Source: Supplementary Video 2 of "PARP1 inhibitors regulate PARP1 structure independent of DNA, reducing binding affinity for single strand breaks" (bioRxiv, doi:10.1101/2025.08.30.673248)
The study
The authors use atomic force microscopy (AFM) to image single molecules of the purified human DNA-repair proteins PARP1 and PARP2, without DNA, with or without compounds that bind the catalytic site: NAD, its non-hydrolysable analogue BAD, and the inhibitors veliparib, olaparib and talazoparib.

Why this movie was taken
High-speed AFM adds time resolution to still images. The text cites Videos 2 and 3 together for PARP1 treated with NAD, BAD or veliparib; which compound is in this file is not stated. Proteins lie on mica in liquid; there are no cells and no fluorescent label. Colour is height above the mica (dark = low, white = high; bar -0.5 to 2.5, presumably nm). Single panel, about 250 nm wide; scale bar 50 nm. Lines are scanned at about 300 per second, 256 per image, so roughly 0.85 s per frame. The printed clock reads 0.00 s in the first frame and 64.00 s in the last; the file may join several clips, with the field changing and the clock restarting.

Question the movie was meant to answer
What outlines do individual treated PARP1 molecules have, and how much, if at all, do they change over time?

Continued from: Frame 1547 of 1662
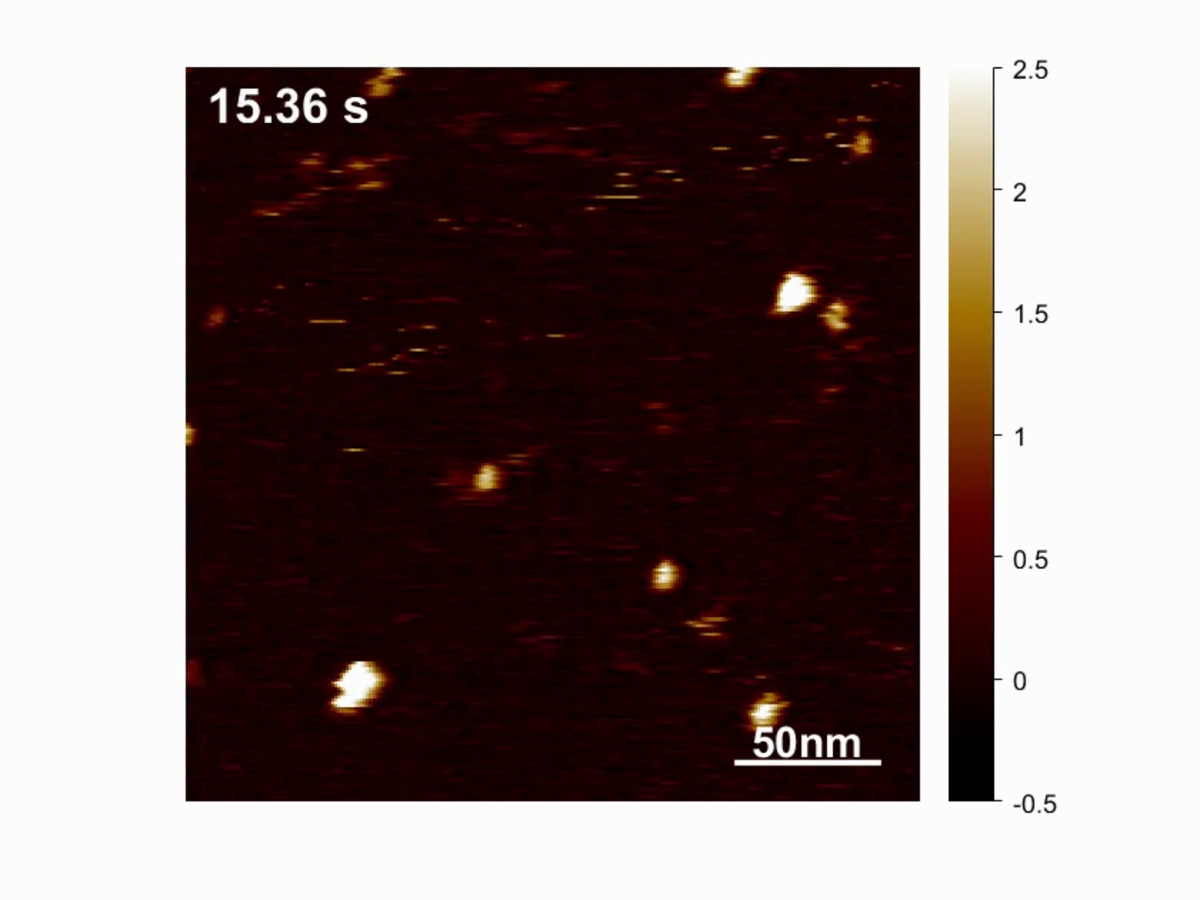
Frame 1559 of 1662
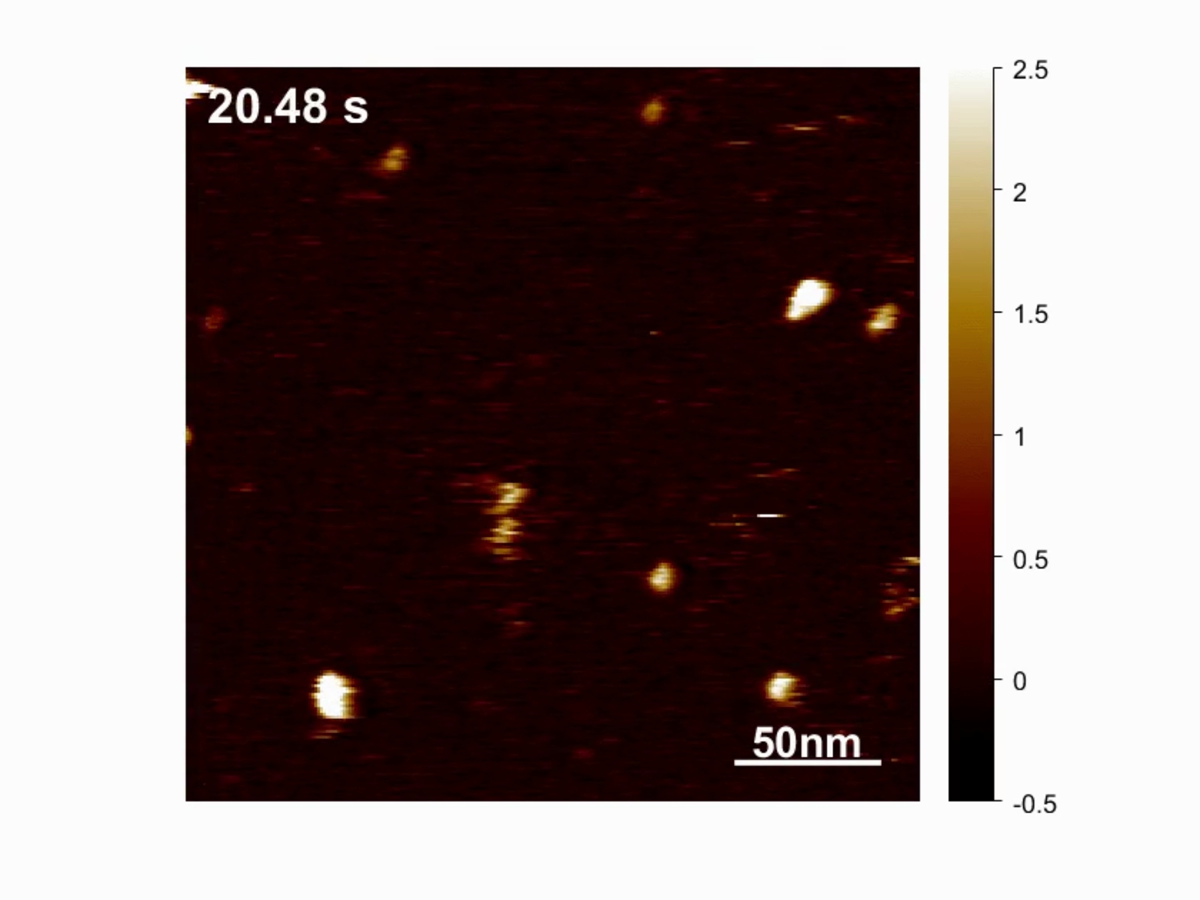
With BAD present, one PARP1 that had stayed compact since the start of this recording now seems to open. The globule left of centre keeps its outline to 19.2 s while wandering nearly 10 nm, with low material flickering around it. By 20.5 s it is replaced by a ragged chain about 25 nm long, centred well over 10 nm away. Its domains have probably separated along their linkers within about 1.3 s, perhaps because its hold on the mica was weakening, although exchange with another protein remains possible. The globule below centre stays compact and in place, so neither field drift nor a general change in imaging explains this.

The lower-right protein goes the other way, from ragged to compact by 19–20 s, as if its domains gathered as it settled.

At the right, the small protein moves from about 16 to 26 nm from its tall neighbour, favouring two separate proteins. The large lower-left body still turns without splitting. BAD again permits both opening and compaction.

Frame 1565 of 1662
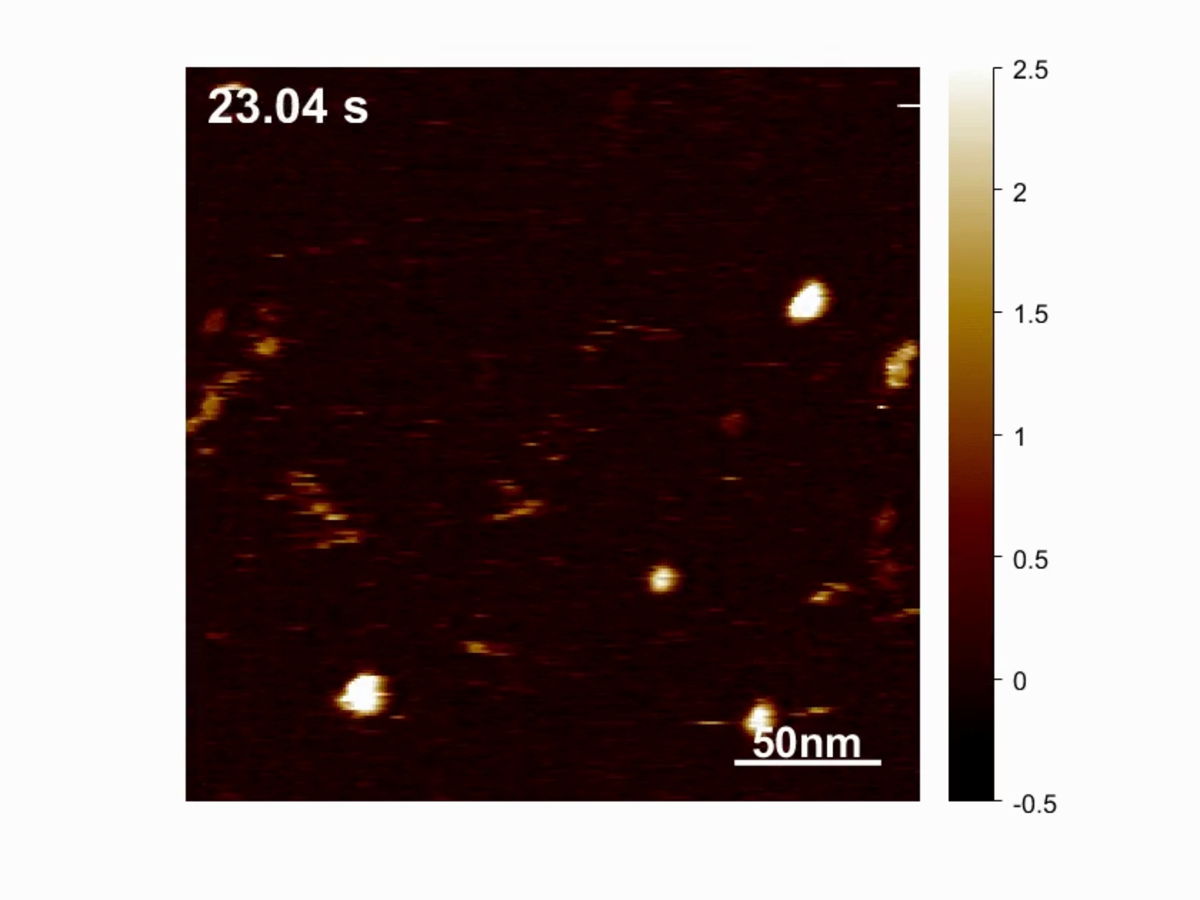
With BAD present, the PARP1 that opened left of centre does not regather here; its successor signals become lower and more scattered. The ragged chain is replaced at 21.8 s by a small irregular spot about 25 nm away and a fainter spot nearer its old site, then by short streaks at 23.0 s. Either its domains are moving too fast to trace, or the protein has left and others are passing. The new low chains toward the left cannot be tied to it.

The globule below centre remains compact and in place. The lower-right globule also stays mostly compact while moving about 13 nm, so a gathered PARP1 can slide without obviously opening; streaks beside it at the end may be a loose segment or passing protein.

The small right-hand protein moves to nearly 40 nm from its stationary tall neighbour, further supporting two independent proteins. The large lower-left body shifts about 11 nm, broadening and then rounding without splitting. Loosening on the mica thus differs between molecules despite shared BAD, and differing surface hold is a plausible cause.

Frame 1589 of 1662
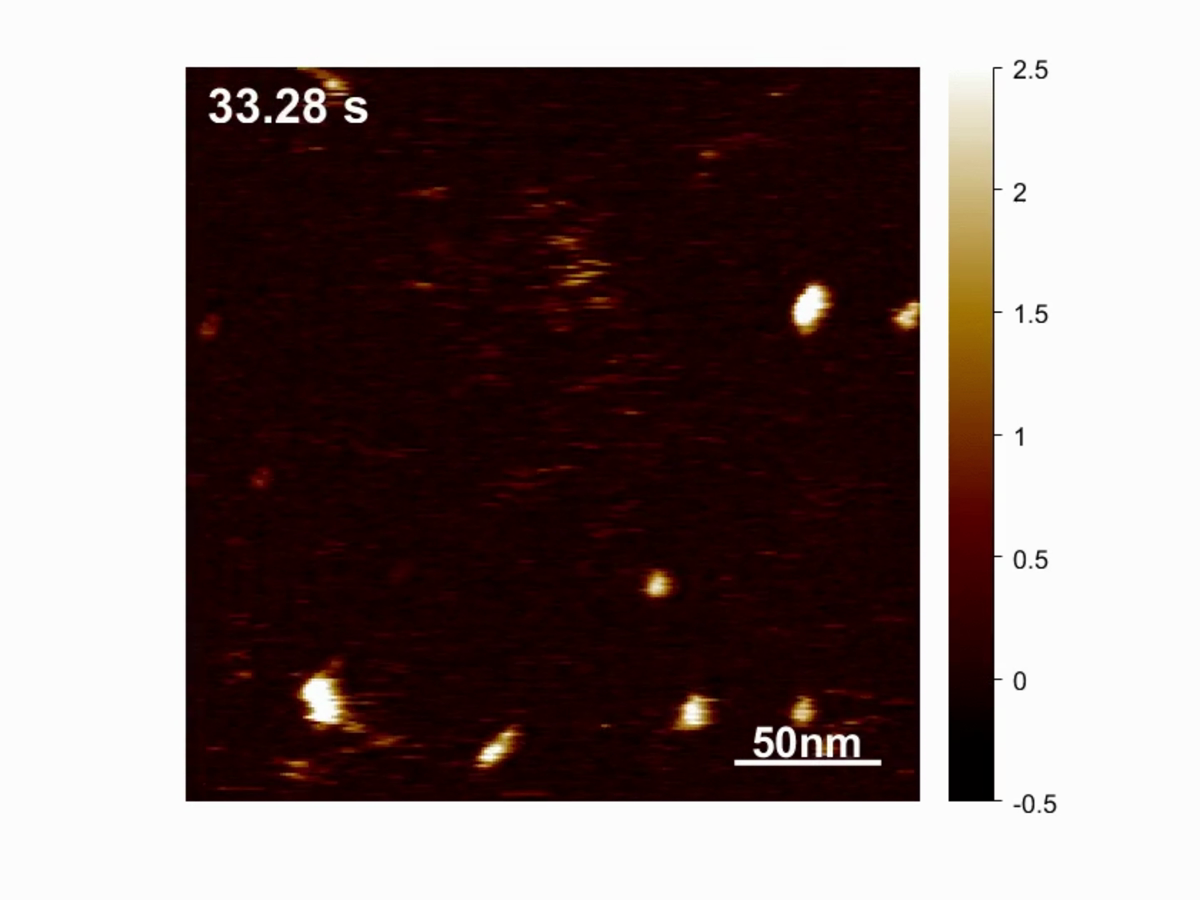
With BAD present, a newly landed PARP1 shows repeated gathering and loosening within a few seconds. Near the bottom, a low, V-shaped molecule appears by 25.6 s, is compact at 26.9 s, elongated and two-lobed at 28.2 s, compact again at 30.7–32.0 s, and a slanted rod about 20 nm long by 33.3 s. It is probably one protein with linked domains, since it stays within about 20 nm, although tip drag could stretch it.

The globule below centre remains compact and in place, while the lower-right one travels about 22 nm to the left and stays mostly gathered, so mobility and opening are again separable. A second spot beside it, scattered at 32.0 s and compact at 33.3 s, is probably another arrival.

The large lower-left cluster becomes crescent-shaped, lobed and fringed as it moves about 14 nm, as expected if its proteins are loosely held. The small right-hand protein approaches its tall neighbour to 23 nm, then retreats, confirming weak or no linkage. Left of centre, the opened PARP1 has not recognisably regathered.

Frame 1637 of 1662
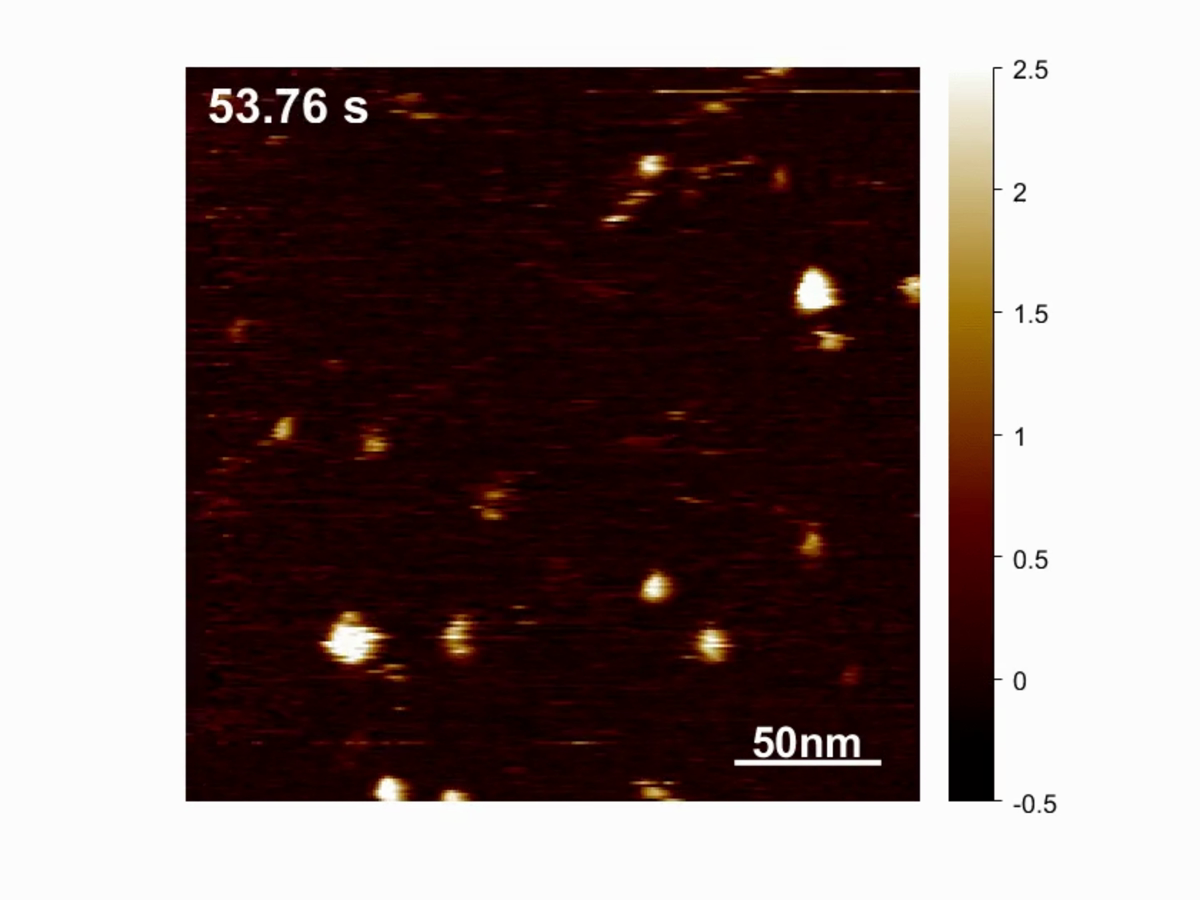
With BAD present, a PARP1 crosses the mica mostly gathered, but it does loosen briefly on the way. The lower-right globule is compact to 41 s, shows as two low lobes about 12 nm apart at 42 s, is compact again at 44 s, and is ragged once more at 46 s as it moves. It closes from about 46 to 21 nm from the stationary globule below centre, then backs off to 27 nm. The stationary one never changes, and the two do not merge, so proximity alone does not make compact molecules cluster.

The rod near the bottom has probably regathered by 35 s and drifts to the image edge, where its full outline is lost. Taller material beside it from about 49 s is more likely a new arrival.

The large lower-left cluster turns for 18 s, then moves about 25 nm between 51 and 54 s and broadens; sharp scan-line streaks beforehand suggest the tip may have dislodged it. A small protein approaches the tall right-hand body to about 15 nm, while low spots and a molecule with a roughly 23 nm tail appear elsewhere. The persistently compact globules thus remain a minority among mobile or open neighbours.

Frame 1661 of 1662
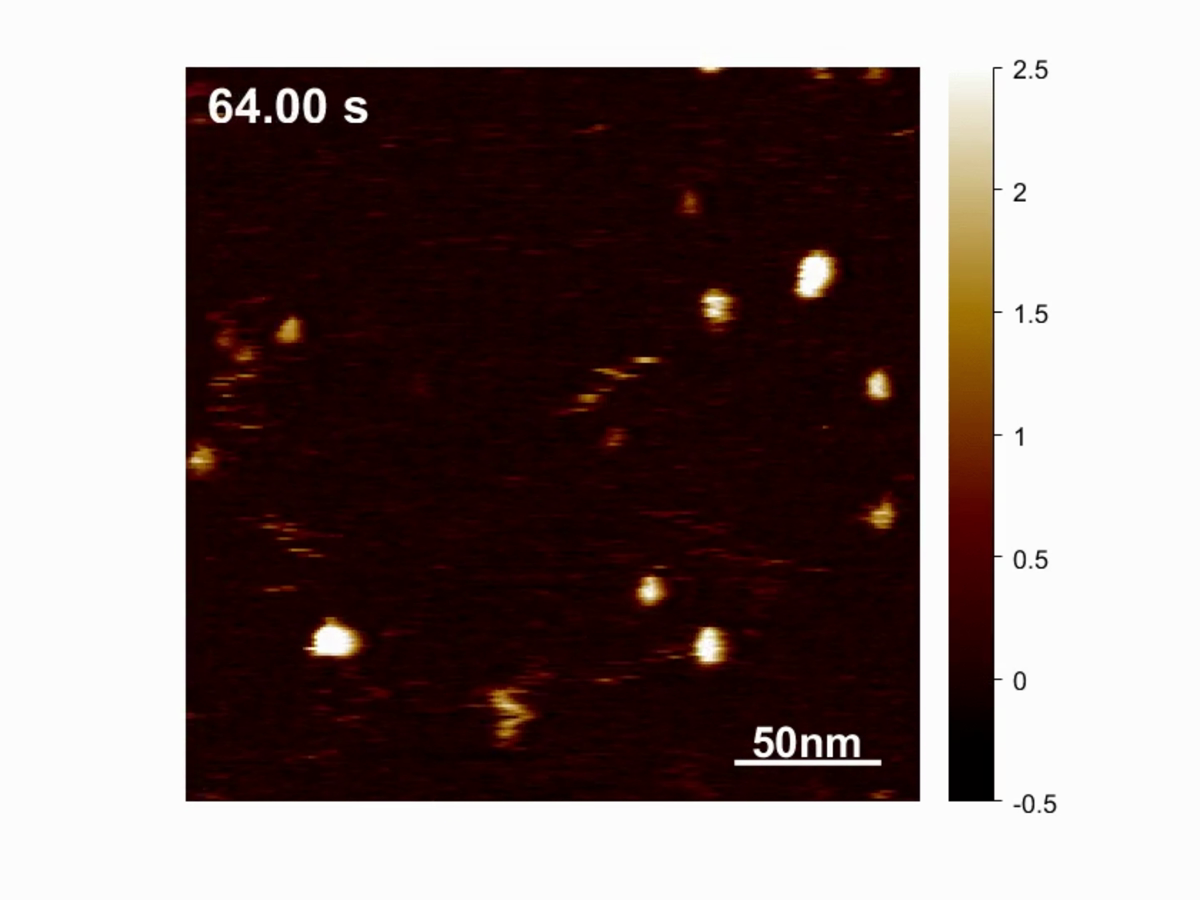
With BAD present, this recording ends as it began: a few PARP1 molecules stay gathered while others loosen, slide or leave. The globule below centre and its lower-right neighbour remain mostly compact about 28 nm apart. A low chain appears beside the former at 57.6 s and is gone by 60 s without visibly opening it.

The small protein near the tall right-hand body touches it at 56.3 s, then sits 27–38 nm away and ends compact, so contact did not produce lasting association. At the right, a ragged molecule probably becomes compact by 61.4 s and stays put. Near it, a large tall body crosses the image edge at 58.9 s and is gone by 60 s, probably an aggregate that failed to stick. The mobile protein beside the large lower-left cluster moves the other way, from compact to a low zigzag about 18 nm long. That cluster still changes outline without splitting.

Across the three BAD recordings, gathered PARP1 can last tens of seconds, yet opening and regathering continue around it. This fits weak contacts between domains. Untreated PARP1 in this study's separate recordings also includes persistent compact molecules, and the pocket's occupancy is unknown, so BAD's contribution cannot be separated from surface hold and tip force.

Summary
PARP1 is a chain of domains joined by flexible linkers, so without DNA it can lie packed as a globule or spread as a loose chain. Both forms coexist in all four clips followed here. In 2C (NAD, to 121 s), one globule stayed compact to about 77 s and then joined with another protein, its volume rising about 1.7-fold. A lower-right molecule likewise gained a partner at 36–43 s. These changes are association, not opening. Three BAD recordings followed. In 2D (to 92 s), the central globule stayed mostly compact to about 75 s, loosened repeatedly, and probably slid some 70 nm at 85 s before regathering. In 2E (to 76 s), globules persisted for tens of seconds in a crowded field with low chains and visiting proteins. In 2F (to 64 s), one globule apparently opened at 20.5 s, another stayed compact throughout, and a newly landed molecule gathered and loosened repeatedly between 25.6 and 33.3 s. This fits weak, reversible contacts between domains, although tip force, surface hold and exchange of proteins could contribute.

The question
Partly answered. PARP1 molecules with NAD or BAD are either compact, about 8–12 nm wide and roughly 2 nm or more high, or open, as low lobed shapes and chains about 20–35 nm long. Some compact outlines barely change for tens of seconds; others open, close or move within seconds. Frames 1157, 1447 and 1661 show compact and open forms side by side; the sequences leading to them show persistence, and 1547–1559 shows a probable opening. The movie does not show that BAD causes compaction: the NAD clip (769–983) looked similar, untreated PARP1 in the study's Supplementary Video 1 also includes persistent single-lobed molecules beside two-lobed and extended ones, and occupancy is invisible. In other work BAD did not detectably bind full-length PARP1 without DNA, and NAD reaches the pocket only rarely (PMC5829251), so many pockets may be empty. Veliparib is in Supplementary Video 3, not in this file.

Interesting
1. Gathered PARP1 can slide without visibly opening, but not always. In 2F the lower-right globule travelled over 20 nm while mostly compact (23–33 s), then split briefly into two lobes at 42 s and regathered; in 2D the central globule loosened just before its slide. Surface hold and domain packing may be only partly independent. Moderately sure. Test: vary salt or surface chemistry and track mobility and outline separately.

2. Compact lifetimes differ widely between molecules in the same BAD solution, from seconds to about a minute. This could reflect sparse occupancy, different landing orientations or slow switching between folded states. Sure of the spread, unsure of the cause. Test: measure dwell times across BAD concentrations and tip forces, with untreated PARP1 and with mutants whose helical domain no longer blocks BAD, and check by single-molecule FRET in solution.

3. Proteins often meet without DNA. Two joined bodies in 2C kept about twice a single globule's volume, and a body in 2F, about 20 by 12 nm and more than three times that volume, changed outline for 64 s without splitting. Sure that volume rises on contact, unsure whether these are specific PARP1 oligomers or aggregates. Test: compare AFM volumes with mass photometry across protein concentrations, with and without BAD.

